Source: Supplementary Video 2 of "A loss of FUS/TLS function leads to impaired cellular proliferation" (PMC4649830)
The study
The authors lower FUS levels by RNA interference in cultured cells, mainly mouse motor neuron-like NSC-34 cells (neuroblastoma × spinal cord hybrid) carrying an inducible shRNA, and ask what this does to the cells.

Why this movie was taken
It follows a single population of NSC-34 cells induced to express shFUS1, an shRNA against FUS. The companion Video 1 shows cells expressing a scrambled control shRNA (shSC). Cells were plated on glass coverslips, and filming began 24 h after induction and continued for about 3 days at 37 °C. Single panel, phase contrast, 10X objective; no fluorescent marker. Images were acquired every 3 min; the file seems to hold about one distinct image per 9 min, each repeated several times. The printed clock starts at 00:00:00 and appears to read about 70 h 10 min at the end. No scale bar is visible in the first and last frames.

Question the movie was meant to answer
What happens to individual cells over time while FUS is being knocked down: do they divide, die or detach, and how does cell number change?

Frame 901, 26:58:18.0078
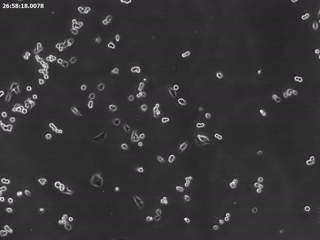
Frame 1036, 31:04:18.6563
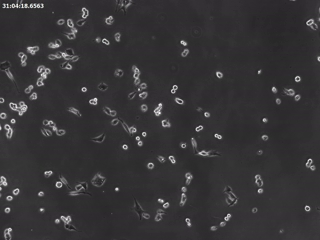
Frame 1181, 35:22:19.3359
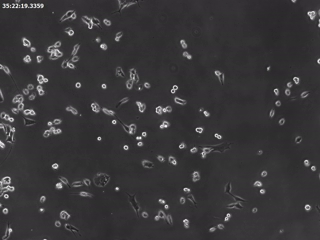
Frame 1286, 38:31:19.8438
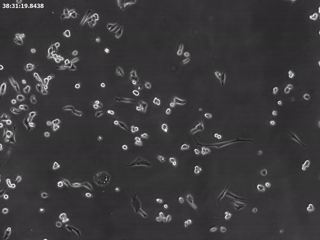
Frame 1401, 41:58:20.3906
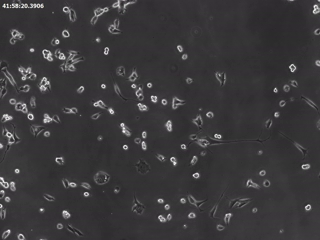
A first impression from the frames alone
Growth stops after about one doubling, without a wave of death and with ample free space. Seen: about 85 cells rise to about 170 by 16–20 h and 190–200 by 27–35 h, then hold for some 35–40 h while the upper right stays largely empty. Deaths are scattered. The notes report that shSC starts similarly and reaches about three times the covered area. Inference: arrest or strong slowing dominates over death. The delay would fit dilution of existing FUS to a threshold, but slow RNAi onset, checkpoint arrest or a population with few divisions left fit too. Counts are accurate only to about 15%.

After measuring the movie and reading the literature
Cells lacking FUS stop multiplying after one doubling
In one film, mouse motor-neuron-like cells losing the protein FUS roughly doubled in number, then divided rarely and slowly dwindled despite empty space, as the source paper already counts and plots.

Several needed tests could not be run: there is one shFUS1 film, no second-shRNA or rescue film, no cell-cycle marker, and dense clusters could not be scored. The film therefore cannot show cause or a FUS threshold.

The core observation is real and already published. In this film the cells grow by about one doubling and then fail to expand although space remains. The authors print counts of 90, 165, 195 and 165 on days 1 to 4, against about 75, 135, 240 and 390 in the scrambled control (Fig. 4a).

The hold is not flat. The authors' number falls 15% after day 3. My trend counter, which misses clustered cells, rises until about 48 h, changes little to 60 h and then declines. Cell area rises to about 54-60 h and then shrinks as cells retract and round.

In one region, 7 isolated cells of roughly 27 became clear pairs during the first 11 h, with about 3 more likely divisions and 1 loss. In the last 11 h there were no clear divisions among roughly 45 cells, at most 1-2 hidden in clusters, and about 4 losses. This supports falling births, but the scoring is regional and unblinded. It also has a weak control: late in the scrambled film I could score only about 2 clear divisions plus 1 possible among very roughly 30 cells, and some isolated cells never divided. The contrast between films therefore rests on net number and coverage, where the control ends at about twice, not three times, the knockdown.

The best explanation is fewer births as FUS falls, plus slight late loss. The paper adds gradual FUS decline and wash-out recovery, halved EdU and no apoptosis markers. However, well counts still double about every two days under knockdown, and day-4 counts elsewhere are down only about 25% from uninduced. The near-complete stall may thus be partly due to filming conditions or choice of field.

The authors infer mitotic arrest from p-H3. Their flow cytometry shows no G2/M rise and many stalled cells look spread, yet many late cells are round, so the movie does not settle this. FUS knockout cells show S-phase delay (PMC8403768).

Verdict: genuine, slightly overstated as a flat hold, and in the source paper.

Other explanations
1. Many births balanced by unscored death (about 15%). Against: 0 clear late births and about 4 losses among roughly 45 cells; no apoptosis markers. For: losses exceed births late, number falls, and dense clusters at upper left were not scored.
2. Chamber, medium, light or field sampling adding to the knockdown (about 35% as a contributor). For: late retraction and rounding; stall stronger than in wells; shape turnover falls in both films after about 50 h. Against: shSC still expands and spreads.
3. Mitotic arrest, as the authors propose (about 20% as main cause). For: p-H3-positive cells about 45%, like nocodazole; many late cells are round and bright. Against: no G2/M rise by flow cytometry; p-H3 is about 21% even in uninduced cells; many stalled cells are spread or bear processes.
4. Few divisions left (under 5%). Against: wash-out recovery.
5. Crowding (under 3%). Against: free space; shSC reaches higher density.

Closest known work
PMC4649830 (source, opened): same film, counts and conclusion that proliferation is impaired; nothing in the core observation is left as new.
PMC8403768 (opened at keyword passages): FUS-/- U-2 OS and FUS-deficient H460 cells proliferate less, with slower replication forks and delayed S phase; in U-2 OS, proliferation is restored by FUS re-expression. Same direction; differs in stable knockout, other cell lines and replication assays rather than this live film.
PMC8304973 (search result only, a check, not opened): FUS expression reduces neural progenitor proliferation; the opposite manipulation.

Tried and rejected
- Automatic shSC cell number: exposure saturates before about frame 660 and contrast is weak later; only normalised coverage used.
- Blob count as true cell number: misses clustered cells and doubles some spread ones.
- My first figure of 10-14 early divisions: on enlarged re-check, 7 clear isolated pairs plus about 3 likely, so narrowed.
- Isolated moving bright cell near x240,y137 as a death: dropped, because it drifts right and remains visible.
- Late shSC divisions as a strong contrast: only 2 clear plus 1 possible in the region scored, so not claimed.
- Shape turnover: lower in shFUS1 at 23-54 h but sensitive to focus and contrast.

